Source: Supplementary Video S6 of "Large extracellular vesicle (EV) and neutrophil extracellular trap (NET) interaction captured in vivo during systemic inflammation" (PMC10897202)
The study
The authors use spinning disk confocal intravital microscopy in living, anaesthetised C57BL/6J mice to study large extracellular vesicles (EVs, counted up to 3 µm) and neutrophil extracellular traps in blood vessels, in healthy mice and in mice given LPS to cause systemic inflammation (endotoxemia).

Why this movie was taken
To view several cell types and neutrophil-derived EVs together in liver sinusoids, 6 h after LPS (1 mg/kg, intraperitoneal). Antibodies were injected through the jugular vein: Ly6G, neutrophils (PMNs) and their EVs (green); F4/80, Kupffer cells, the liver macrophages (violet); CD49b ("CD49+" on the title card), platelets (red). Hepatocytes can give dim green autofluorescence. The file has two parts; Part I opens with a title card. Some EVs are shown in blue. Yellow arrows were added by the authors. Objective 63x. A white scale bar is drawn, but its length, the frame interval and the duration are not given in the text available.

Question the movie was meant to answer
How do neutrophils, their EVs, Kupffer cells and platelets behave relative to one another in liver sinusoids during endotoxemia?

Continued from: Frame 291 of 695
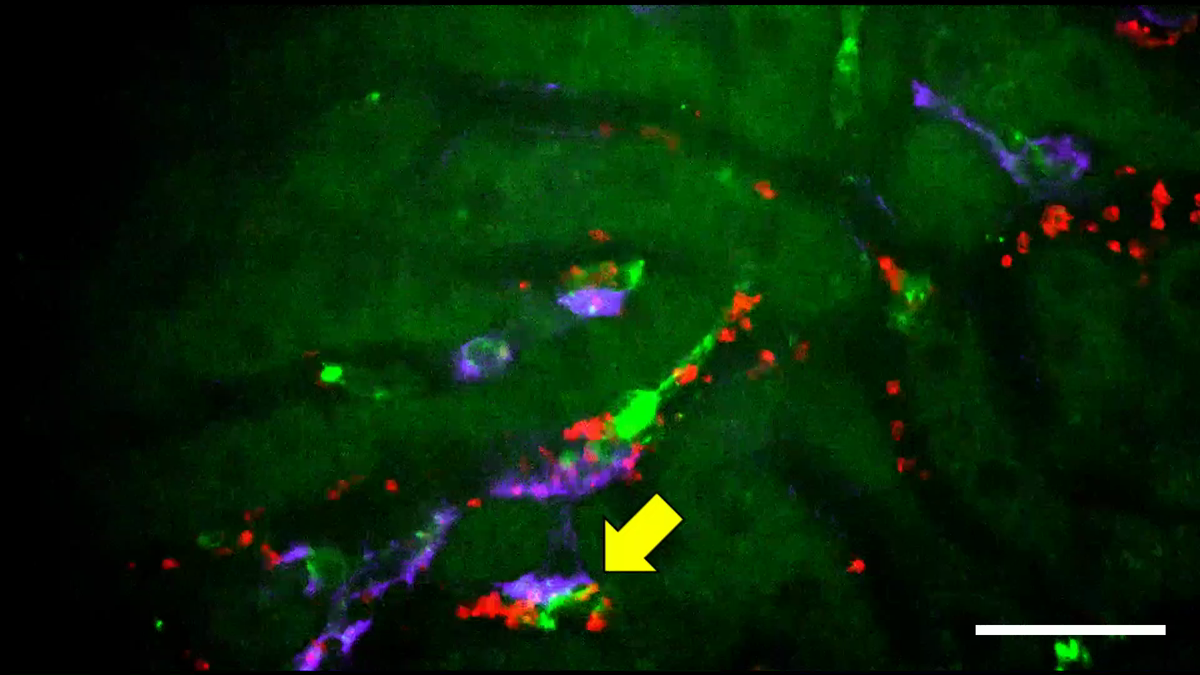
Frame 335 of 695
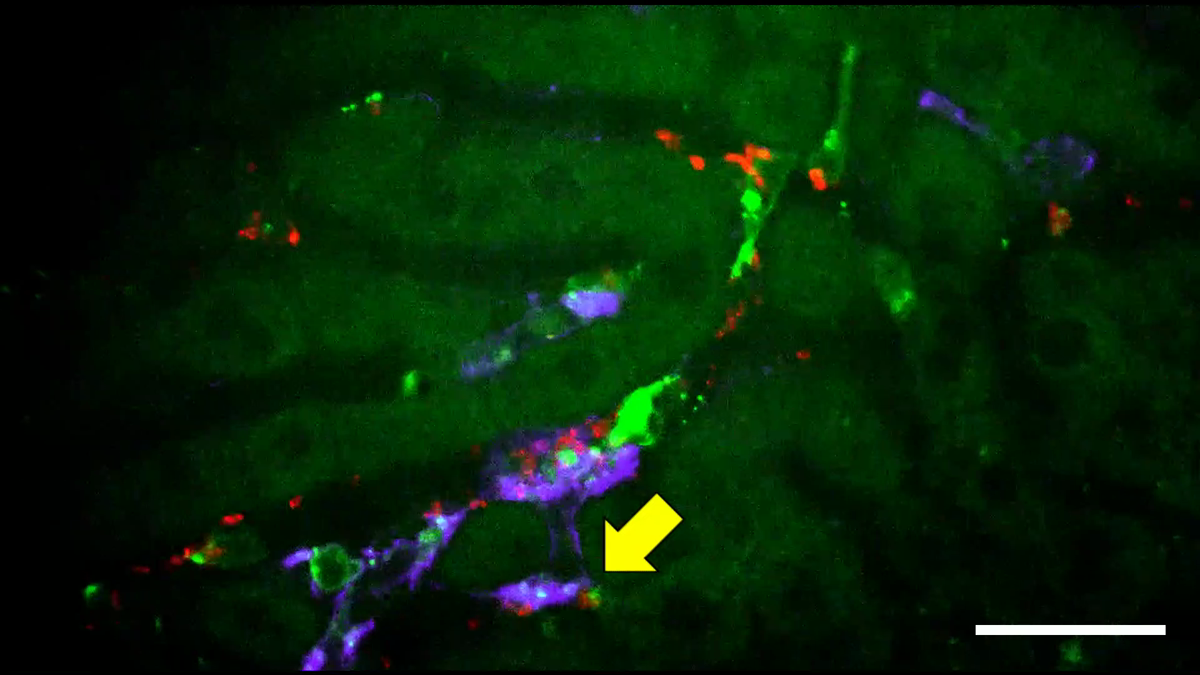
The Kupffer cells look like the fixed framework of these clusters, and the large one now shows a fuller F4/80 body holding several platelets and a round Ly6G-positive body much smaller than a neutrophil. That body stays in place once it appears, so it is probably a captured vesicle or fragment, on the surface or inside. A forked F4/80 process sharpens toward the marked Kupffer cell, which loses most of its platelet clump and Ly6G band. Another Kupffer cell cradles a rounded, Ly6G-outlined neutrophil between its processes.

The strand that seemed to be the bright neutrophil's tail proves to run on to a second, platelet-dotted neutrophil at a sinusoid junction, briefly linking the two. Its near end then parts from the Kupffer-bound cell and draws back toward the junction, leaving platelets along the vacated stretch and fine Ly6G specks beside the bright cell. The strand is thus probably the trailing tail of the junction neutrophil, although a tether between the cells is possible. Because Kupffer cells and platelets in separate sinusoids fade or sharpen together, a depth change probably explains much of the rest, so neither platelet release nor Kupffer process growth is established.

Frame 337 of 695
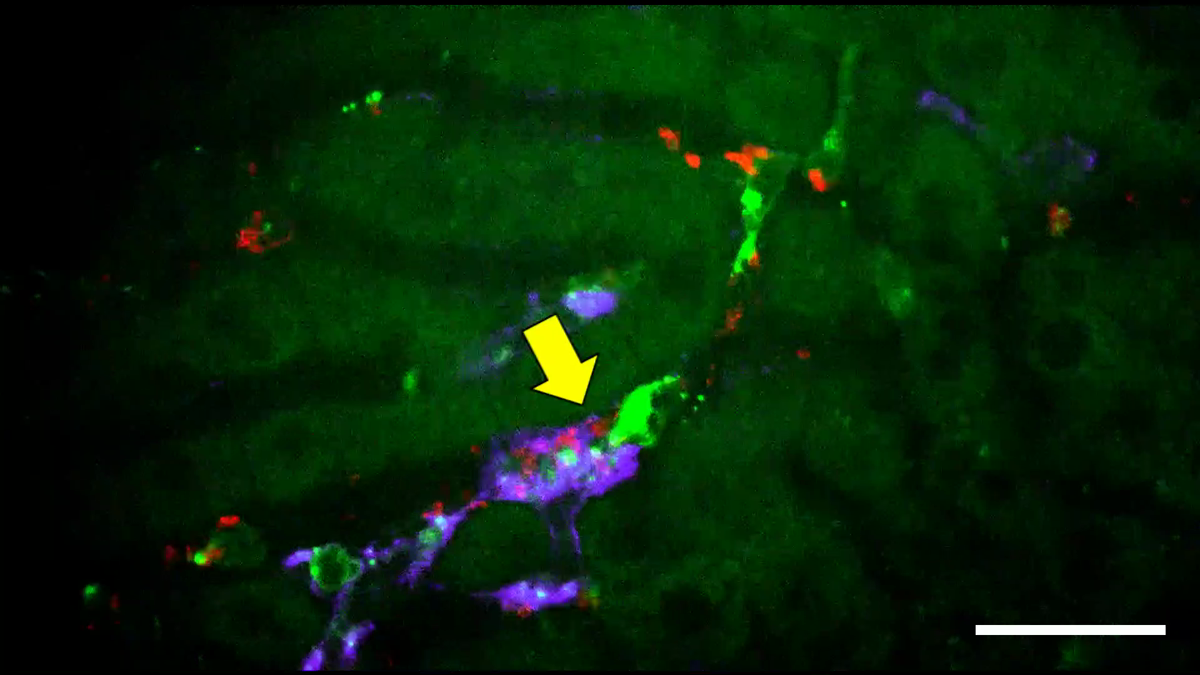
The three-way contact on the large Kupffer cell holds over this very short interval, and the authors now mark it. The strongly Ly6G-positive neutrophil stays pressed against one end of the macrophage, with platelets at the junction and more across the F4/80 surface. In other endotoxemia work, platelets bridge such cells through P-selectin and integrins; here they are placed to do so, but the neutrophil also seems to touch F4/80 directly. The small round Ly6G body keeps its place among the platelets, consistent with capture, though surface and interior still cannot be told apart.

A free platelet clump in another sinusoid rearranges into a looser, loop-like group without leaving, so its platelets are probably tethered but mobile. The Kupffer cell in the neighbouring channel keeps its dense F4/80 end and its fainter extended portion, part of which is now merely hidden by the authors' arrow. A distant Kupffer cell dims, which suggests a slight depth shift.

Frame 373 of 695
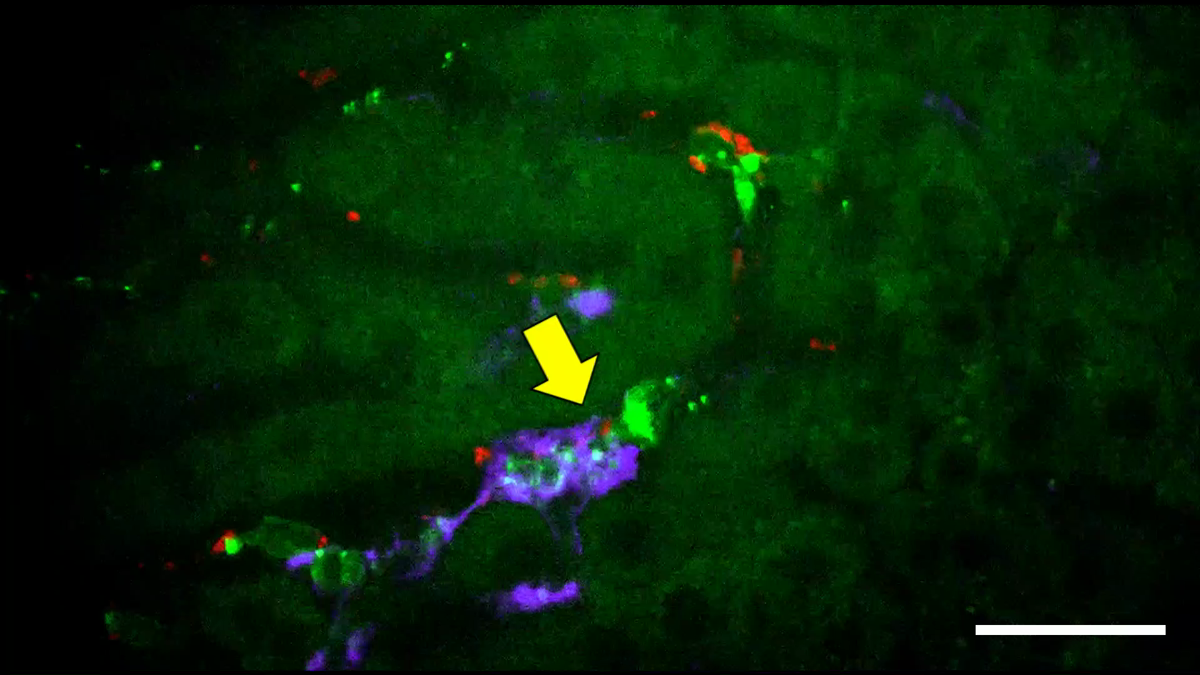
The Kupffer cell keeps its neutrophil while its platelet cover thins, so that contact may not depend on a thick platelet layer. Platelets over the F4/80 body fall away through the interval; one remains near the junction with the neutrophil. Platelet signal elsewhere also falls by about half, so depth or bleaching may contribute. Ring-like Ly6G outlines emerge within the F4/80 area beside the persistent small bodies. They could be engulfed or surface-bound neutrophil material, exposed by a slight depth shift. The attached neutrophil shortens from a tapered to a compact shape, leaving puncta nearly fixed beyond it, probably membrane held on the wall.

At the sinusoid junction, the Ly6G-bright strand keeps shortening toward its neutrophil, as a tail being drawn in would. The junction is crowded: a platelet-rimmed outline lies on one side, a faint second neutrophil outline spans the mouth of the opposite branch, and a third neutrophil with a bright end abuts it. Elsewhere, another neutrophil elongates toward the Kupffer-cradled one, its opposite end Ly6G-bright and platelet-tipped, which again fits rear-end capture.

The free platelet clump breaks up, while a few platelets line up beside another Kupffer cell, so platelet adhesion is dynamic and local.

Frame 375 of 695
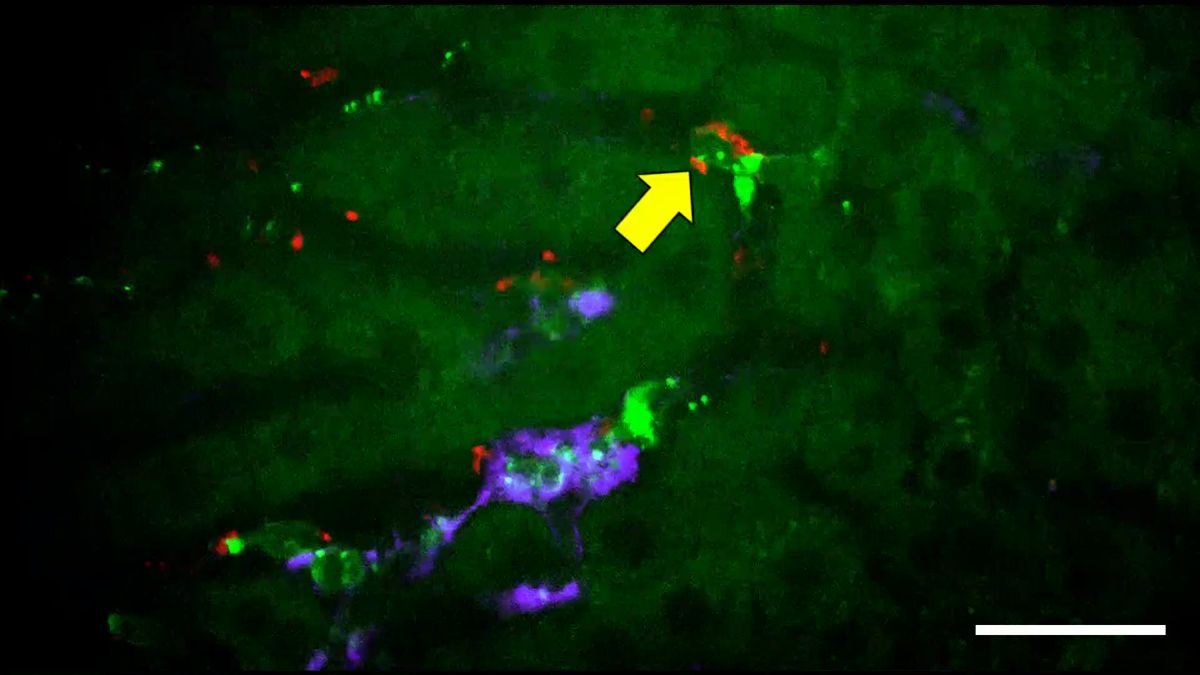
The neutrophil at the sinusoid junction, now marked by the authors, keeps its platelets over this very short interval. Platelets cap one side of its faint Ly6G outline and one sits at the far end, while the Ly6G-bright tail still points into the branch below. Bridging the mouths of two channels may help it stay lodged, with platelets adding adhesion. A thin Ly6G line from the bright end into the opposite branch is clearer; it lies where the upper edge of an adjoining neutrophil outline was seen, so it is probably that cell's margin rather than a free tether.

Loosely held platelets change faster. The row beside the smaller Kupffer cell rearranges, a platelet appears just outside it, and singles appear or vanish in other channels, as expected with residual flow. Faint Ly6G signal lies between that row and the F4/80 body, so these platelets may be sitting on a neutrophil rather than on the macrophage, as I had implied. The large Kupffer cell, its neutrophil and the fixed Ly6G puncta are essentially unchanged.

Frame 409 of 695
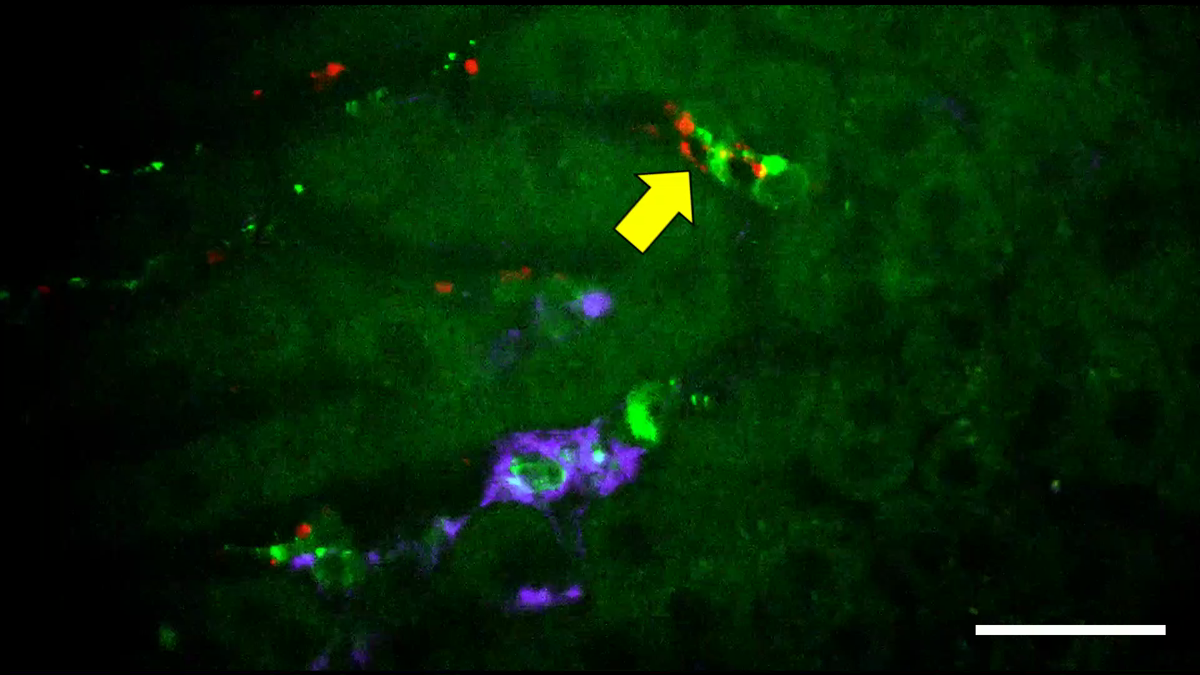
The neutrophil at the sinusoid junction is drawing its Ly6G-bright tail out of one branch, while a rounded, thinly outlined body about the size of a neutrophil sharpens in the opposite branch. An outline occupied that branch before, so this need not be a change of direction: the tail's own cell may be rounding the corner, or a neighbour may be coming into focus. The bright Ly6G signal meanwhile separates into two patches, one beside the platelet-rimmed cell and one capping the rounded body, so at least two neutrophils probably abut rear to rear. Platelets first bunch on the platelet-rimmed side, then string along the bright strand, while the rounded body's outer margin stays bare. This again fits platelet capture at the rear, perhaps through PSGL-1.

The neutrophil beside the Kupffer-cradled one also draws its bright tip gradually inward, sheds most platelets there and leaves a fine, beaded Ly6G trail, a plausible source of vesicles.

The large Kupffer cell loses its remaining platelets yet keeps its neutrophil. Its Ly6G outlines resolve into a closed ring enclosed by F4/80, strengthening the case for engulfed neutrophil material, although a wrapped surface body remains possible.

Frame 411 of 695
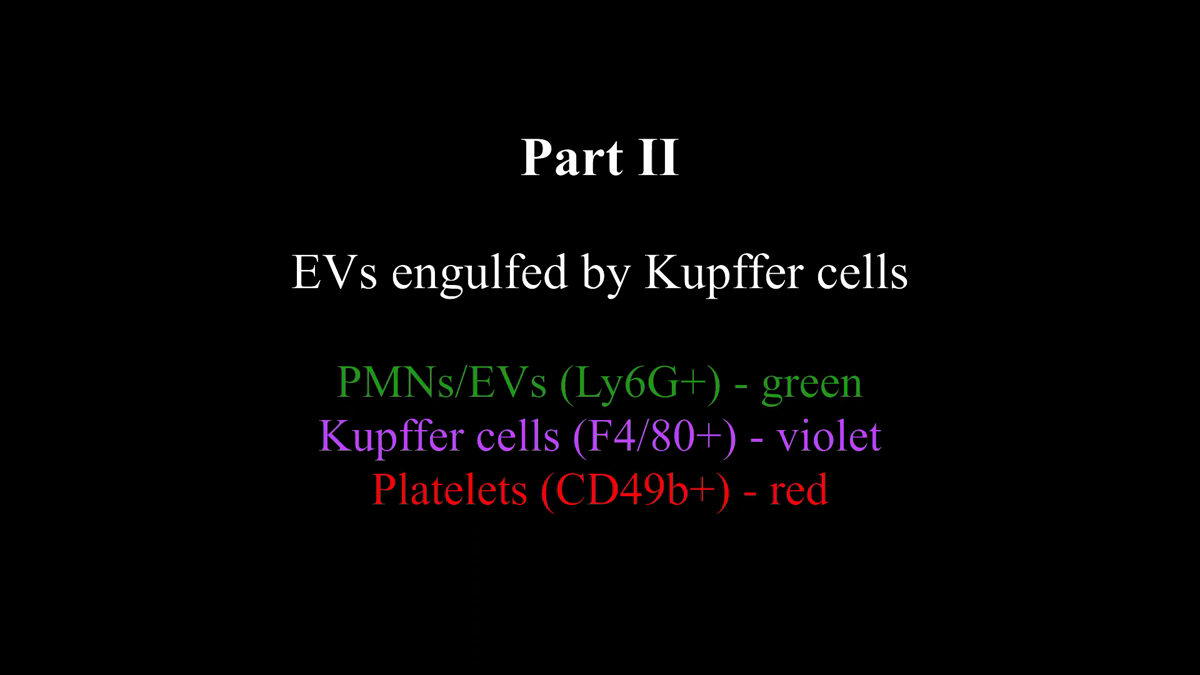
The question now moves from contact to uptake: this frame is the title card for Part II, "EVs engulfed by Kupffer cells", so it shows no tissue and no response. Engulfment is the authors' reading, still to be tested in the coming views.

Kupffer cells are well placed for this job, being fixed in the bloodstream. In other work, macrophages recognise vesicles through exposed phosphatidylserine, complement and scavenger receptors, then enclose them in phagosomes for degradation. Clearing neutrophil vesicles could limit the spread of their proteases and inflammatory signals, though the cargo might also activate the macrophage.

Part I left candidates, not proof. The closed Ly6G ring within the large Kupffer cell is several platelets wide, so it is probably a neutrophil or large fragment; the small bright bodies beside it fit vesicles better. Stronger evidence would be Ly6G particles seen entering and staying enclosed by F4/80. Anti-Ly6G antibody held by the macrophage's Fc receptors could imitate uptake.

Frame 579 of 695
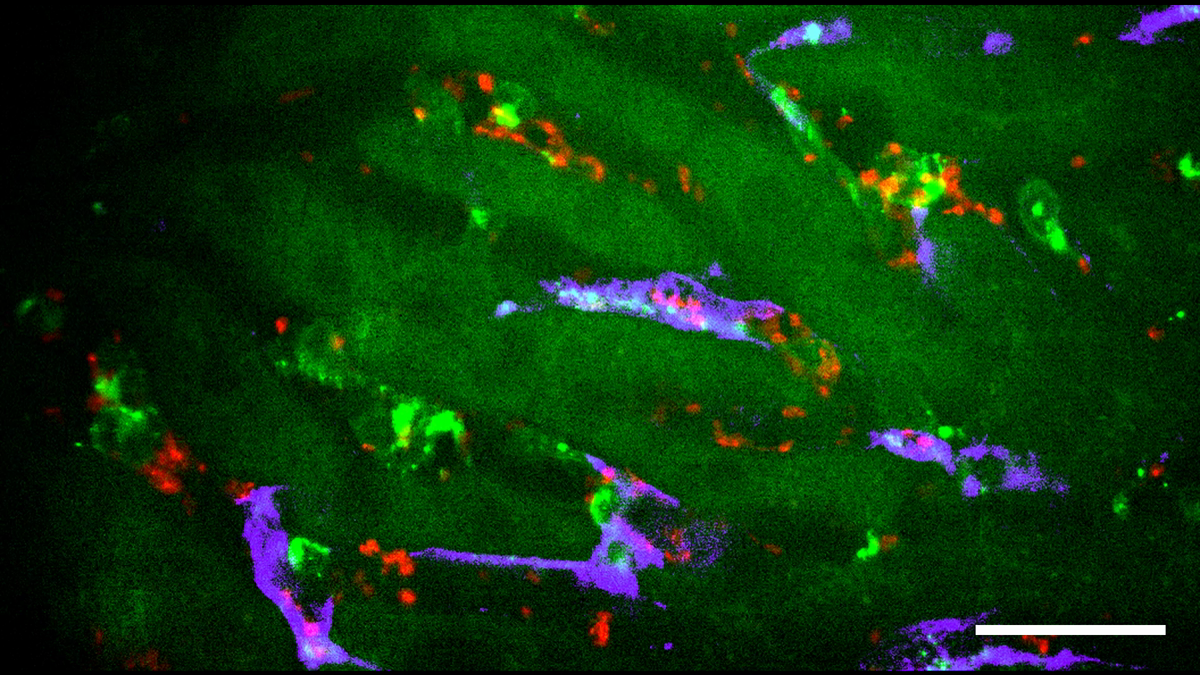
The Kupffer cells in this new tissue view hold much more small Ly6G-positive material than most in Part I, as expected if they clear neutrophil vesicles from sinusoidal blood. The elongated central macrophage carries many Ly6G-positive patches within its F4/80 outline, most far smaller than a neutrophil and crowded toward one end. Platelets overlap its middle, and a faint neutrophil ringed by platelets abuts its other end. A beaded Ly6G trail by neutrophils in a nearby channel is a plausible local vesicle source.

The load varies: the branched Kupffer cell cradling a Ly6G-outlined neutrophil shows little overlap except near its base, while another holds larger round Ly6G bodies in its folds, more like neutrophils or fragments. That unevenness argues somewhat against uniform antibody capture by Fc receptors, but macrophage autofluorescence or surface-bound vesicles remain possible. One view shows overlap, not entry; particles staying enclosed over time would support engulfment.

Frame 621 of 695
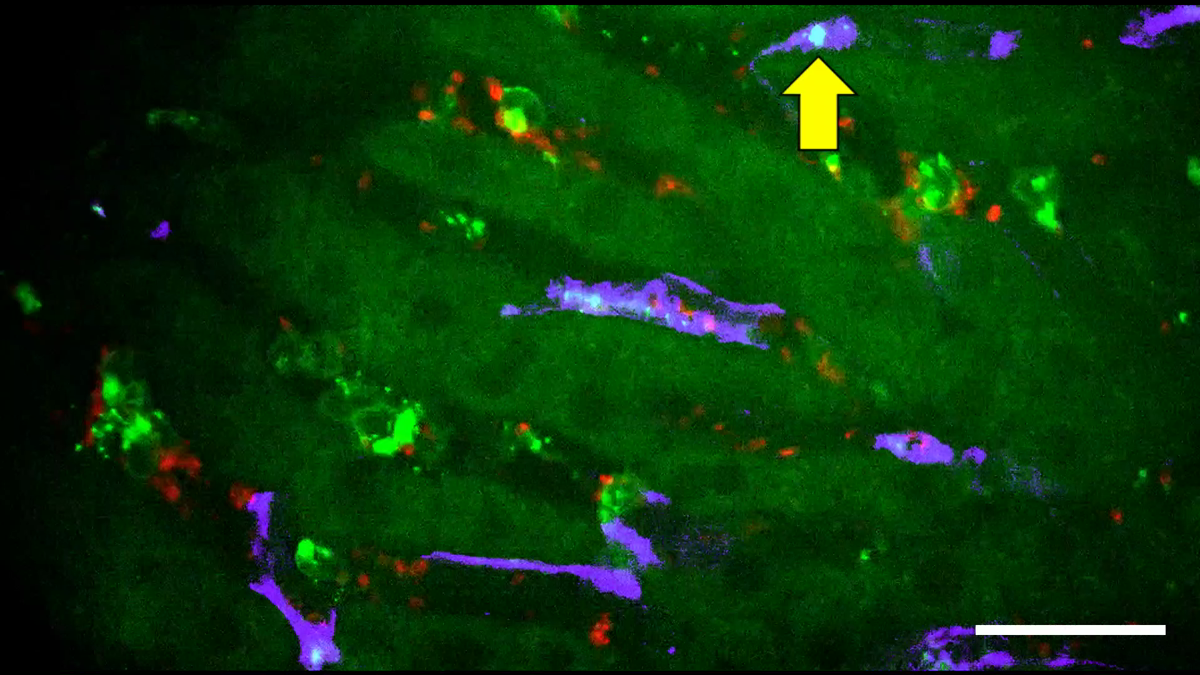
The Kupffer cells keep part of their Ly6G-positive material while neighbouring cells change, as expected if vesicles are firmly captured or already engulfed. In the central macrophage, first marked by the authors, the patches crowded at one end persist, but those in its far half largely fade, so overlap with F4/80 falls by nearly half although the F4/80 area shrinks only by about an eighth. Depth, bleaching or loss of surface-held material could explain this. Fewer platelets remain on it too. The authors then mark another Kupffer cell whose compact Ly6G body was present from the start, hardly moves and does not shrink. This stability argues against a passing vesicle, but no particle is seen entering, so uptake probably happened earlier and tight surface binding remains possible.

Several structures thin together, including the branched Kupffer cells' processes, so a depth shift is likely. It could also explain why the platelet-ringed neutrophil beside the central macrophage fades. In the upper channel, a Ly6G strand shortens stepwise to a bright spot, perhaps a retracting neutrophil. Another neutrophil resolves into a ring with one Ly6G-bright end and beaded specks opposite, a plausible vesicle source, though no budding is visible.

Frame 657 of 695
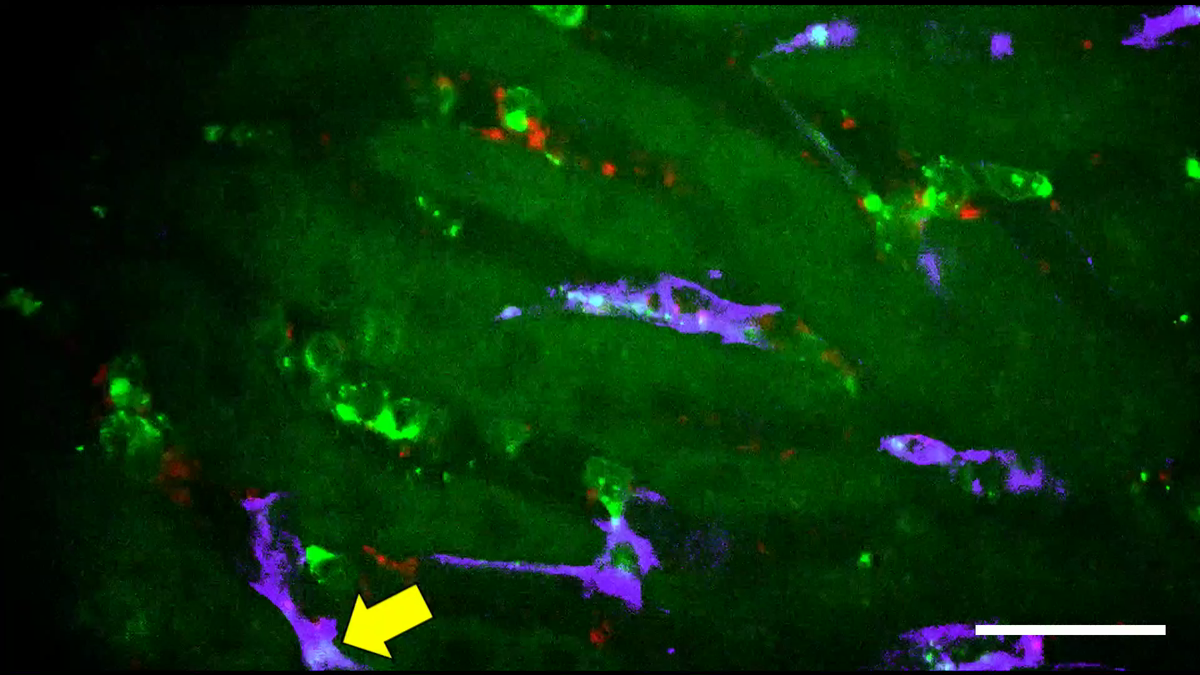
The Kupffer cells keep their Ly6G cargo while neighbouring neutrophils move and reshape, which sets retained material apart from passing cells. The authors now mark the forked macrophage, whose Ly6G overlap stays at the base of its F4/80 body throughout. The central macrophage also keeps small Ly6G patches at the same end, though its platelet signal thins. This fits phagosomal storage, but entry is still not seen and tight surface binding remains possible.

In the channel near the second marked Kupffer cell, a row of Ly6G spots sharpens, keeps its positions, then fades with a change of focus, like Part I's anchored trail. Farther along, a compact Ly6G body advances to join the platelet-rimmed neutrophil group, whose platelet cover shrinks. The neighbouring neutrophil steadily elongates, its Ly6G-bright end facing away from the group, so it is probably crawling toward it. Another neutrophil's ring collapses into a beaded, Ly6G-bright row, which may be shape change or shedding.

The branched Kupffer cell now loops around a Ly6G-edged interior below its attached neutrophil, perhaps a wrapping contact. However, F4/80 processes sharpen elsewhere and the faded neutrophil beside the central macrophage reappears, so a depth shift contributes.

